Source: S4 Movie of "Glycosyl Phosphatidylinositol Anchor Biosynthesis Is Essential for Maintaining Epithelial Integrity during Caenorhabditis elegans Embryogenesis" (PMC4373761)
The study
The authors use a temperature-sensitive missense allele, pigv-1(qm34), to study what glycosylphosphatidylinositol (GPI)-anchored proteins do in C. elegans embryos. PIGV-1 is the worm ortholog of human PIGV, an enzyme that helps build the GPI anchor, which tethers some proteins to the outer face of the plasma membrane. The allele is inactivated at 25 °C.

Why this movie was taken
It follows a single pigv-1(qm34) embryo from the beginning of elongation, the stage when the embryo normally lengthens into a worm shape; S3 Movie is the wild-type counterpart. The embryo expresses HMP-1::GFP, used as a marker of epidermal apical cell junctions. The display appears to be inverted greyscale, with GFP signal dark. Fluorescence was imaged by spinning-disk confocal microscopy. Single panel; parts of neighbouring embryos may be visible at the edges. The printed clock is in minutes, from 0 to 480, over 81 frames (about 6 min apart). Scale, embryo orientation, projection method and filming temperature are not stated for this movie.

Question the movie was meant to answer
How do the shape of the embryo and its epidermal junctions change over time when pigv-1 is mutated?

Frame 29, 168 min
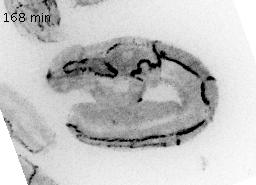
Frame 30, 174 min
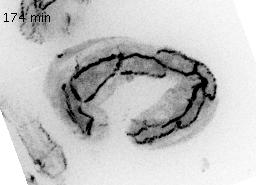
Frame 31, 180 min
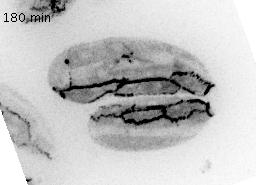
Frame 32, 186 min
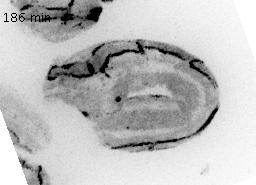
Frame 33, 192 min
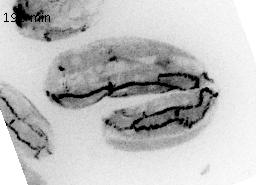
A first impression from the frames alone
Lengthening stops and the tail falls back while the embryo still rolls vigorously. Seen: the tail reaches farthest forward at about 162-168 min and is shorter in later comparable postures, yet large rolls continue to at least 288 min. Known: late elongation needs muscle contraction to be transmitted through attachments to the epidermis, and the gained length to be held by actin and matrix. Inference: movement is present but its mechanical gain is not retained, as in a ratchet that slips. The defect may lie in attachment, in actin shortening or in a GPI-dependent apical matrix rather than in muscle activation.

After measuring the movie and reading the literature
Mutant worm embryo shortens while still rolling
In one filmed worm embryo making too few membrane-anchored surface proteins, the body reached about twofold length and then, in flat projection, lost roughly a tenth of it over two hours while still rolling in its shell; whether the shortening began before a tissue rupture is suggested but not proven.

Two decisive tests cannot be run here: three-dimensional length, because only a projection exists, and repetition, because the only other mutant movie shows an earlier ventral defect and ends at 150 min. What follows concerns one embryo.

A worm embryo first lengthens by squeezing its epidermis; beyond about twofold it needs muscle contractions whose gains must be held by cortex and outer matrix. The first reader saw the tail fall back while the embryo still rolled.

That observation holds in projection. The traced midline falls from 321 px at 168 min to 281 at 288; the seam-cell row, in the other posture, falls from 300 px at 180 min to 251 at 312, against a simulated error of 6-7 px. Tail-tip medians move from 82 to 113 px in frames with clean contours, but tail reach is noisy: with all 14 early frames, four lie within or beyond the later range. Measured from 132 min rather than the peak, midline loss is within error until after 234 min. Late mask area also drops by up to 7%, so tilt or dimming is not excluded. Rolling recurs until 288-294 min.

Order is less certain. Detached material appears beside the head at 216-228 min. The midline is already shorter at 186 min, yet the seam row is clearly shorter only at 240. The authors' legend blames anterior rupture. The movie questions this without refuting it, because a breach may be hidden and the head is notched from 132 min. By eye the wild type passes twofold by about 66-90 min and hatches, but I did not trace its length.

I favour a weakened epidermal surface that does not hold length, at about 43%. ERM-1 rescue supports it, and normal static actin and myotactin make gross structural failure less likely. Weak rescue by epidermal expression speaks against it. Hidden rupture is the main rival, then posture. The slipping ratchet, and any specific attachment, actin or matrix fault, is untested.

The behaviour is of a known kind. Apical-matrix-depleted embryos arrest at least an hour before rupture, and some roll; a spectrin/PAK mutant is described as retracting. I found no report of retraction upon GPI loss in two searches or in the source passages read. What remains new is one embryo's projected shortening, worth measuring in 3D with a leak marker.

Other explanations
(a) Hidden rupture first, then pressure loss and shortening: about 30%. For: the authors' legend attributes arrest to anterior rupture; the head is notched from 132 min; seam-row loss is clear only after debris. Against: no debris seen at 186-210 min despite rolls. Untested: no leak marker.
(b) Posture or projection, no real shortening: about 18%. For: tail swings over 70 px between consecutive frames; late mask area falls up to 7%. Against: persists about two hours, two postures, length as well as reach. Untested: no z data.
(c) Intestinal or canal cysts widen and shorten the body: about 7%. For: such cysts occur and the authors suspect internal pressure. Against: none recognisable here, but this channel is poor for cysts.
(d) Phototoxicity or decline: about 2%. The wild type hatched in S3; doses unknown.
(e) Passive rolling by neighbours: not supported at 132-192 min; for later rolls, when hatched animals crawl nearby, not excluded.

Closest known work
NEAREST OPENED: PMC5769628. Same: loss of apical matrix proteins (NOAH-1/2, FBN-1, LET-4, SYM-1) gives arrest near twofold to threefold and rupture at least an hour later, so integrity loss is said not to explain arrest; noah-1(RNAi) and pak-1; noah-1/2 embryos still roll. Differs: not GPI; net shortening not stated in the passages read; fbn-1; noah-1 embryos do not roll.
PMC11189629 (opened in passages): says a spc-1/pak-1 mutant retracts because pre-stretch is not maintained, citing Lardennois 2019, which I did not find or open. Same: retraction from failed retention. Differs: actin/spectrin genes.
PMC4395870 (passages): FBN-1 and head deformation; a lead only. PMC10339035 (keywords): no GPI passage found.
LEFT AS NEW: projected shortening with continued rolling in one GPI-deficient embryo.

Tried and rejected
First tip detector took in the whole eggshell; only its shell-restricted correlation kept. Area in a check merged neighbours; discarded. Second detector used only where the contour looked right, a choice made by eye. Debris below the egg at 144-192 min lies outside the egg outline, so not counted as leakage. Tail advance after about 324 min not used: mask fooled by blobs and swelling. rol-6 in the strain does not discriminate, since the HMP-1::GFP wild type also moves. My earlier wording that shortening precedes rupture, and that midline and seam row agree on timing, was too strong and is withdrawn.

